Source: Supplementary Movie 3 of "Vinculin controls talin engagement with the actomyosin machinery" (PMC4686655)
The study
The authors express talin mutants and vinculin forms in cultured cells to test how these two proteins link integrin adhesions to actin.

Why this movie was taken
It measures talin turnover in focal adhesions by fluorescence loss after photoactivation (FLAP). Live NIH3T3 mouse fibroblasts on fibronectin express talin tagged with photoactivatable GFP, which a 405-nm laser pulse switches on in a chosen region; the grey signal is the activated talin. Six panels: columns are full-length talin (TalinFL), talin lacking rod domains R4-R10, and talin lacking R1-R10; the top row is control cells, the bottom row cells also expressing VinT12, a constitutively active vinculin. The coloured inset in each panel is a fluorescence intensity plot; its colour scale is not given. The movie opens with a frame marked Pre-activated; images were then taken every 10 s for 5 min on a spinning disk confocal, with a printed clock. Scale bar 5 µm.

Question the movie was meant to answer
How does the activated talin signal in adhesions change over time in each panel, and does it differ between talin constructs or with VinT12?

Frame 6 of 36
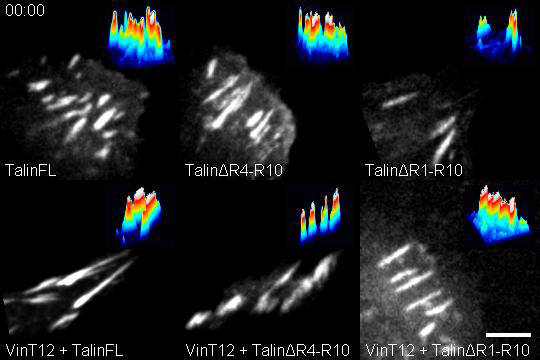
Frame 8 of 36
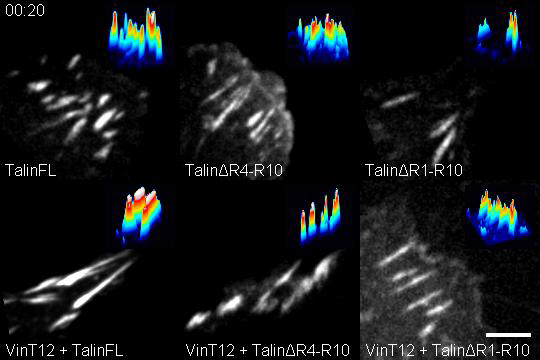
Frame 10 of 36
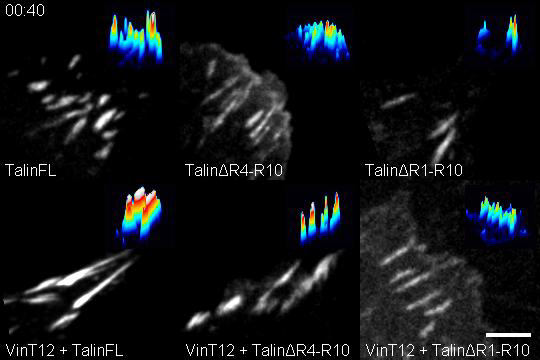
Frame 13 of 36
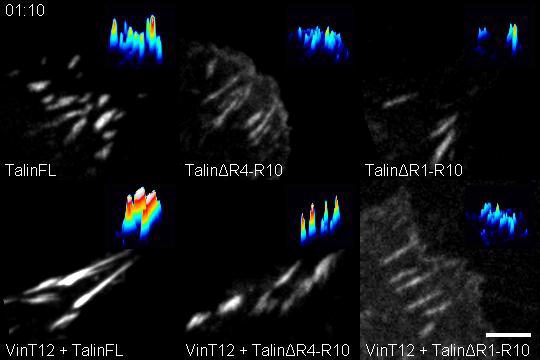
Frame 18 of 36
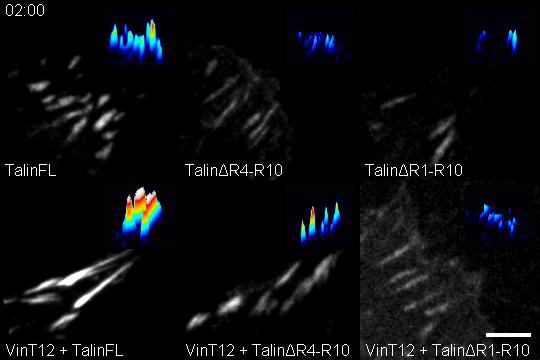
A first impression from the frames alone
Active vinculin is associated with faster, not merely unchanged, loss of talin lacking R1-R10. Seen: at 00:40 the VinT12 cell keeps about half of its TalinΔR1-R10 adhesion signal, against roughly 70 to 75 per cent in the control cell, although unactivated background in the VinT12 cell should make its retention look too high. If VinT12 simply could not bind this construct, no change would be expected. Inference: VinT12 may lock the cell's own full-length talin onto integrins and actin, so the deletion mutant is outcompeted for strong sites and occupies weak, rapidly exchanging ones. Alternatively, a larger free pool in this cell contributes a fast-diffusing component over the adhesions.

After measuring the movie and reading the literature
Faster talin loss: probably just two different cells
In this movie a shortened talin leaves adhesions faster in the one cell with active vinculin than in the one control cell, but the gap is confined to about the first 80 seconds, is no larger than the spread among identically treated cells, and is absent from the authors' pooled measurements.

The decisive test, more ΔR1-R10 cells with and without VinT12, cannot be run here: the movie has one cell of each, and none of the five other movies opened contains this construct. The claim therefore rests on 1 of 1 pair, and the paper's pooled data go against it.

Talin lacking R1-R10 keeps only the two vinculin-binding sites in R11-R13, so active vinculin should hold it weakly. The first reader saw it leave faster in the VinT12 cell and proposed that VinT12 locks the cell's own talin in place and displaces the mutant.

The observation is there. After subtracting haze beside each adhesion, three control adhesions keep 77% at 40 s and six VinT12 adhesions 65%; half-loss takes 105 and 67 s. The sign survives 12 mask and ring settings. Clipping should hide rather than create it, and drift or repeated frames do not explain it. The same method detects the expected stabilisation of full-length and ΔR4-R10 talin by VinT12. The gap builds for about 80 s; afterwards the two cells decay alike (half-times 146 and 144 s).

The interpretation is not supported. The adhesion ranges overlap (p = 0.095). Three full-length talin cells without VinT12 in NIH3T3 range from 0.83 to 0.95 at 40 s, and three in talin-null cells from 0.84 to 0.98, so two cells can easily differ by 0.12; this is another construct, so only a guide. Above all, Fig. 2b,c pools 25-66 adhesions and finds overlapping curves with half-times near 69 and 73 s, FRAP gives about 24 and 22 s, and ΔR1-R10 adhesions respond to VinT12 in none of three measures after Y-27632.

Why this pair differs is inferred. The VinT12 cell has more activated haze (38% vs 14% of adhesion signal), which spreads from centre to edge in the first minute. Against haze as sole cause, normal local subtraction leaves the gap nearly unchanged, and about 1.75 times the ring value is needed to remove it. Bleaching may contribute; no correction is described. I withdraw my earlier view that the VinT12 cell is the typical one: with a paper-like background the two cells fall either side of the pooled curve.

Competition between mutant and full-length talin is real here, but the paper shows the mutant displacing full-length talin; with VinT12 it is untested.

Verdict: a real difference between two example cells, not evidence that active vinculin speeds loss of ΔR1-R10.

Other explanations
- VinT12 locks endogenous talin and the mutant is outcompeted (first reader), about 5%. For: 1 of 1 pair has the right sign; competition for adhesions exists in NIH3T3. Against: in Supp. Fig. 3a it is the mutants that displace TalinFL, and pooled FLAP and FRAP show no acceleration. Competition in the presence of VinT12 is untested.
- Mobile or loosely bound pool as the whole cause in this pair, about 15% (overlaps with the main explanation). For: checks. Against: needs about 1.75 times the neighbouring haze.
- Stronger photobleaching in the dimmer VinT12 cell, about 10% as contributor (overlaps). For: its background ends below the pre-activation level (about 23 to 17); no bleach correction is described. Against: bleaching would continue, but decays match after 80 s. Laser dose per panel unknown.
- Clipping, drift, repeated frames: the first biases the other way; the others are not found in the relevant frames.
- Premise that VinT12 cannot bind ΔR1-R10: too strong. Two sites in R11-R13 remain, and vinculin/talin ratio is reduced about fivefold, not to zero.

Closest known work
PMC4686655 (source, opened; nearest): same constructs, cells and assay; pooled result is no effect. What is left as new is only that one example pair in its movie departs from the pooled curves.
PMC12088951 (opened, passages): re-models these FLAP data; treats ΔR1-R10 and ΔR4-R10 as talin without vinculin's contribution; no acceleration by VinT12 in the passages read.
PMC3580286 (opened, passages): active vinculin stabilises adhesions through talin binding, lost with A50I; no talin deletion mutant in the passages read.
PMC7039207 (opened, one passage): force-independent talin-vinculin association; nothing on this comparison found.
Other search results seen as titles and abstracts only.

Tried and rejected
Template regression, unsaturated pixels and peak values give the same gap, as do 12 mask/ring settings; the loosest mask (4 settings) failed and was discarded. Haze scaling removes the gap only near 1.75x. Drift and repeated or blended frames not found. Re-zeroed clocks show the gap ending by about 80 s. TalinFL controls in S2, S4, S6, S7, S9 were measured for cell-to-cell spread. Withdrawn: "VinT12 cell is typical" and "difference only in the first 40 s".

